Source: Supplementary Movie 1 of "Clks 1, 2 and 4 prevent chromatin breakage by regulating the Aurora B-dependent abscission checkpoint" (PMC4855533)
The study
The authors ask whether the Cdc-like kinases Clk1, Clk2 and Clk4 have a role in late cytokinesis in cultured human cells. They reduce these kinases with siRNA or block them with the inhibitor TG003, and examine the midbody, the microtubule-containing structure in the bridge between two daughter cells.

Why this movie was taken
It is the control, without inhibitor, for comparison with TG003-treated cells. Human colon carcinoma BE cells transiently express mCherry:tubulin (red), which labels alpha-tubulin and so microtubules; some of the signal can also be diffuse. There is a single panel, fluorescence only, from an inverted widefield microscope with a 40x objective, at 37 °C. There are 9 frames, one every 5 min over 40 min. The printed clock is min:sec, from -10:00 to 30:00; the caption does not say what time zero marks. No scale bar is given. Neighbouring cells are partly in view.

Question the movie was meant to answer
In an untreated cell, how does the tubulin signal change during and after division, especially between the daughter cells, and when?

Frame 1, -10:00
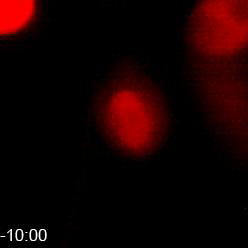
The central cell is probably in mitosis, with much of its tubulin gathered into a spindle: mCherry:tubulin is concentrated in one elongated body, surrounded by a dimmer, compact, rounded cytoplasm that would hold mostly unpolymerised tubulin. The long axis of this body is probably the pole-to-pole axis, along which the daughters would later separate. Widefield blur hides individual fibres and poles, and chromosomes are unlabelled, so I cannot separate metaphase from early anaphase. No furrow, second cell body or bridge is visible, so cytokinesis has not visibly begun. The neighbours differ in brightness, as expected from uneven transient expression.

In animal cells generally, spindle microtubules pull sister chromatids apart at anaphase, then antiparallel microtubules bundle between them as the central spindle. This bundle helps direct RhoA activation and the actomyosin ring, whose constriction compacts it into the midbody. ESCRT-III later cuts the bridge beside the midbody, after microtubules there are cleared. If chromatin is trapped in the bridge, Aurora B signalling delays that cut. The study asks whether Clk1, Clk2 and Clk4 act in this late step. This uninhibited cell supplies the reference timing for when microtubules bundle between daughters and how long they persist.

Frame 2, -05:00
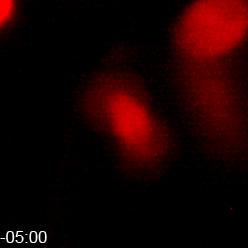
The cell has very probably passed through anaphase and begun cytokinesis, with its microtubules still gathered in one body that now lies between the two future daughters. The rounded cytoplasm has lengthened by roughly a third into two dim lobes with a waist between them, as expected when a RhoA-driven actomyosin ring pulls in the cortex. The concentrated mCherry:tubulin spans that waist. It is about as long as before but roughly a fifth narrower, so it fills less of the longer cell and leaves the poles dim. It is most likely becoming the central spindle: antiparallel microtubules bundled by PRC1 and centralspindlin in other animal cells, and being squeezed together by the furrow. The lobes lie roughly, within about 15-20°, along the earlier spindle's long axis, which supports reading it as the pole-to-pole axis; the body itself has turned by about 10°.

The midzone is also about 10% brighter, but a neighbour brightened too, so the redistribution is stronger evidence than intensity. The bundle is still broad, so this is not yet a thin bridge with a mature midbody. Going from spindle to furrowing within 5 min suggests that the cell was already at or near anaphase onset at -10:00.

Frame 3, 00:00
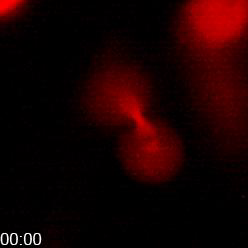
The furrow has now ingressed nearly all the way, and the cell has become two rounded daughters joined by a narrow neck packed with microtubules. The broad midzone body has turned into a thin mCherry:tubulin bundle, brightest at the neck and flaring into each daughter. This hourglass is what a closing actomyosin ring should produce as it gathers central spindle microtubules, and it supports the earlier central spindle reading.

Both daughters' cytoplasm is brighter while the concentrated tubulin has shrunk, so much of the spindle has probably depolymerised and released tubulin dimers, although a focus change could contribute. A small tubulin spot deep in the lower daughter, in line with the bundle, may be a spindle-pole or centrosomal remnant.

The bundle is continuous, with no visible gap, so nothing indicates microtubule clearance or abscission. It is probably an early bridge whose midbody is still forming. Time zero may mark this stage, but that is a guess.

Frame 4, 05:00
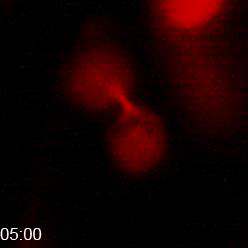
The daughters are now held together by a narrowing intercellular bridge, and ingression appears largely complete. The mCherry:tubulin bundle between them is slimmer and no longer reaches as far into the lower daughter, so the central spindle has probably lost its outer microtubules while its overlapping core persists. In other animal cells, this is how the remaining microtubules become the stable bundle of the midbody. The bundle still crosses the neck without a visible break, so abscission has not visibly begun. Widefield blur would hide a small midbody dark zone.

In the lower daughter, the discrete spot has given way to broad tubulin signal, either because a polar remnant dispersed or because it left focus. A darker patch remains between this signal and the bridge, with tubulin fanning around it; chromatin or a reforming nucleus could exclude tubulin there, but DNA is unlabelled. Because the neighbours moved too, the pair's displacement is mostly field drift rather than migration.

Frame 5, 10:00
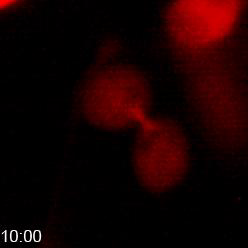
The daughters remain connected by the microtubule bridge, which is being reshaped more slowly now that the rapid furrowing phase is over. The mCherry:tubulin bundle still runs from one daughter into the other, but it stands out about a quarter less than at 5:00. It also looks slightly pinched and fainter near its middle, with a brighter stretch on each side. This fits a midbody forming where antiparallel microtubules overlap, although the dip is close to what blur and compression can produce. It is not a clear gap, so it shows neither microtubule clearance nor abscission. The daughters' cytoplasm has hardly dimmed, so bleaching is an unlikely cause; further loss of outer microtubules is more probable, though a small focus change remains possible.

Both daughters stay rounded and about as far apart as before, so they have not visibly respread or pulled on the bridge. The darker patch beside the bridge persists in the lower daughter, and a small one is faintly visible in the upper daughter. Tubulin-excluding re-forming nuclei are possible, but unproven without a DNA label.

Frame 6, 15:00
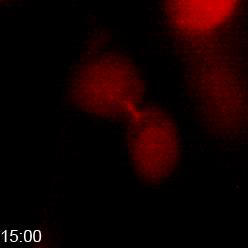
The bridge is maturing: its microtubules are being reduced to a compact, midbody-like bundle. The flared ends that reached into each daughter at 10:00 have largely gone, leaving an mCherry:tubulin rod about a quarter shorter and a fifth narrower, confined mostly to the neck. Its core has lost only about a tenth of its contrast, so the loss is mainly from the ends and flanks. Microtubules outside the stabilised antiparallel overlap have probably depolymerised or joined the daughters' interphase arrays, although sharper focus could account for part of the thinning. The rod's core still lies along the line joining the two cells, so nothing shows that the bridge has bent or pivoted.

The rod still joins the two cells without a clear break. The faint central dip is no more convincing than before, so a midbody dark zone remains unproven, and nothing shows microtubule clearance or abscission.

The lower daughter looks more elongated mainly because it is slightly narrower, and the upper one has not broadened, so respreading has not visibly begun. Their separation is almost unchanged, giving no sign of strong pulling on the bridge. The lower daughter's darker patch persists, while the upper one's is no longer distinct, weakening its reading as a nucleus.

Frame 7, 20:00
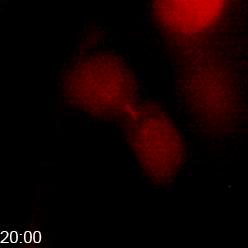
The bridge is losing more of its microtubules while still joining the daughters. Its mCherry:tubulin rod is about a quarter shorter and stands out about a quarter less than at 15:00, though it is no thinner at this resolution. It remains well above the dim cytoplasm of the neck, but now only about matches the brightest cytoplasm of the cell bodies. The cell bodies have kept their signal, so bleaching alone is an unlikely explanation, though the fine rod would be especially sensitive to a small focus change. The remaining microtubules are probably the stabilised midbody core. In other animal cells, such loss precedes ESCRT-III-mediated abscission, but the rod shows no convincing gap here, and tubulin cannot report whether the membrane is cut.

The lower daughter has swung by about 15-20° without lengthening, and the distance between the two cell bodies has grown by about 7%. This may be the start of respreading, and could begin to put tension on the bridge. Its sharp dark patch has blurred into a dim zone beside the bridge, which weakens the earlier suggestion that it was a re-forming nucleus.

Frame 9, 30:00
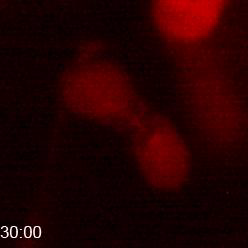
The bridge keeps losing bundled microtubules but has not lost them all. At 25:00 the mCherry:tubulin rod is still distinct, about as long as at 20:00 and about a sixth weaker in contrast. By 30:00 its contrast has fallen to about half its 20:00 level, leaving a faint rod of similar length, now dimmer than the brightest cytoplasm of either daughter but still above the cytoplasm beside it. The cell bodies have lost less than a tenth of their signal once the raised background haze is allowed for. That argues against bleaching and favours disassembly of the midbody bundle, although slightly softer focus at 30:00 probably exaggerates the last step. In HeLa cells, the bridge microtubules are severed, which needs spastin recruited with ESCRT-III, well before the membrane is cut (PMC10908825). Here the remnant still spans the neck with no clear gap, so neither severing nor abscission is shown.

The cell bodies have moved a further 10% or so apart since 20:00, leaving a dim cytoplasmic shoulder of the lower daughter beside the bridge. Both remain fairly rounded, so respreading is limited.

In this uninhibited cell, then, a narrow microtubule bundle joined the daughters by about 0:00, weakened steadily, and was still detectable at 30:00 with about a fifth of its 0:00 contrast. That is the reference for judging persistence in TG003-treated cells.

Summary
Dividing cells reuse their microtubules. The spindle separates chromosomes, then its antiparallel midzone microtubules are bundled, squeezed by the actomyosin ring and retained as the midbody bundle until the bridge is cleared for abscission. That mechanism is known from other animal cells; only tubulin is labelled here.

At -10:00 the cell held its mCherry:tubulin in one elongated body, probably a spindle. By -5:00 a waist had formed around a body about as long but narrower, probably the central spindle. By 0:00 the furrow had nearly closed, leaving two rounded daughters joined by a thin, hourglass-shaped bundle, with more diffuse tubulin in their cytoplasm. From 5:00 to 10:00 the bundle dimmed. By 15:00 its flared ends had gone, leaving a short rod in the neck, which shortened and faded by 20:00 and was still distinct at 25:00. At 30:00 a faint rod still spanned the neck while the cell bodies kept most of their signal, so the bundle had probably disassembled in large part, but not completely. The daughters moved somewhat apart after 15:00 and respread little.

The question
In this untreated cell, tubulin moves from a spindle-like body (-10:00) to the midzone (-5:00), forms a narrow bridge bundle by 0:00 and is trimmed to a rod by 15:00. Measured above its surroundings, the bundle keeps about 65% of its 0:00 contrast at 10:00, 45% at 20:00, 35-40% at 25:00 and 20% at 30:00. The decline is therefore gradual and starts well before 20:00, although the drop between 25:00 and 30:00 is steep. The movie answers the question partly. The bundle's formation and gradual weakening are clear. Its final loss is not shown: the rod is still detectable at 30:00, and slightly softer focus there may exaggerate its fading. Abscission is not shown either: signal still crosses the neck, and no membrane marker is present. One cell sampled every 5 min cannot set normal variation.

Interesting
First, the bridge bundle weakened steadily over 30 min with no visible cut. In HeLa cells the bridge microtubules are cut about 90 min after furrow ingression on average, and the membrane later still (PMC10908825), so this movie probably ends before severing. In the paper's companion TG003 tubulin movie, by contrast, a strong bundle is present up to 10:00, and by 15:00 no tubulin joins the two daughters. Confidence that the bundles differ is fairly high, but with one cell each, confidence that the inhibitor is the cause is low; many cells with tubulin, membrane and CHMP4B markers would test this.

Second, a dim lobe lies on the side of the upper daughter away from the bridge in nearly every frame. It is already visible at -5:00, before the daughters have formed, so it is not a respreading protrusion. It may be a persistent polar bleb, a retraction fibre, or a process of an overlapping cell; the companion phase-contrast control movie, apparently of the same cell, shows strands from neighbours meeting the cell there. I am fairly sure the lobe is there, but not what it is; membrane and F-actin labels would distinguish these.

Third, the daughters differ: from about 20:00 the lower one has its tubulin concentrated away from the bridge, leaving a dim shoulder beside it, near where a dark patch lay at 10:00 and 15:00. This could reflect a displaced nucleus, uneven cell height or unequal microtubule regrowth. Confidence is low; DNA and centrosome labels in three dimensions would decide.

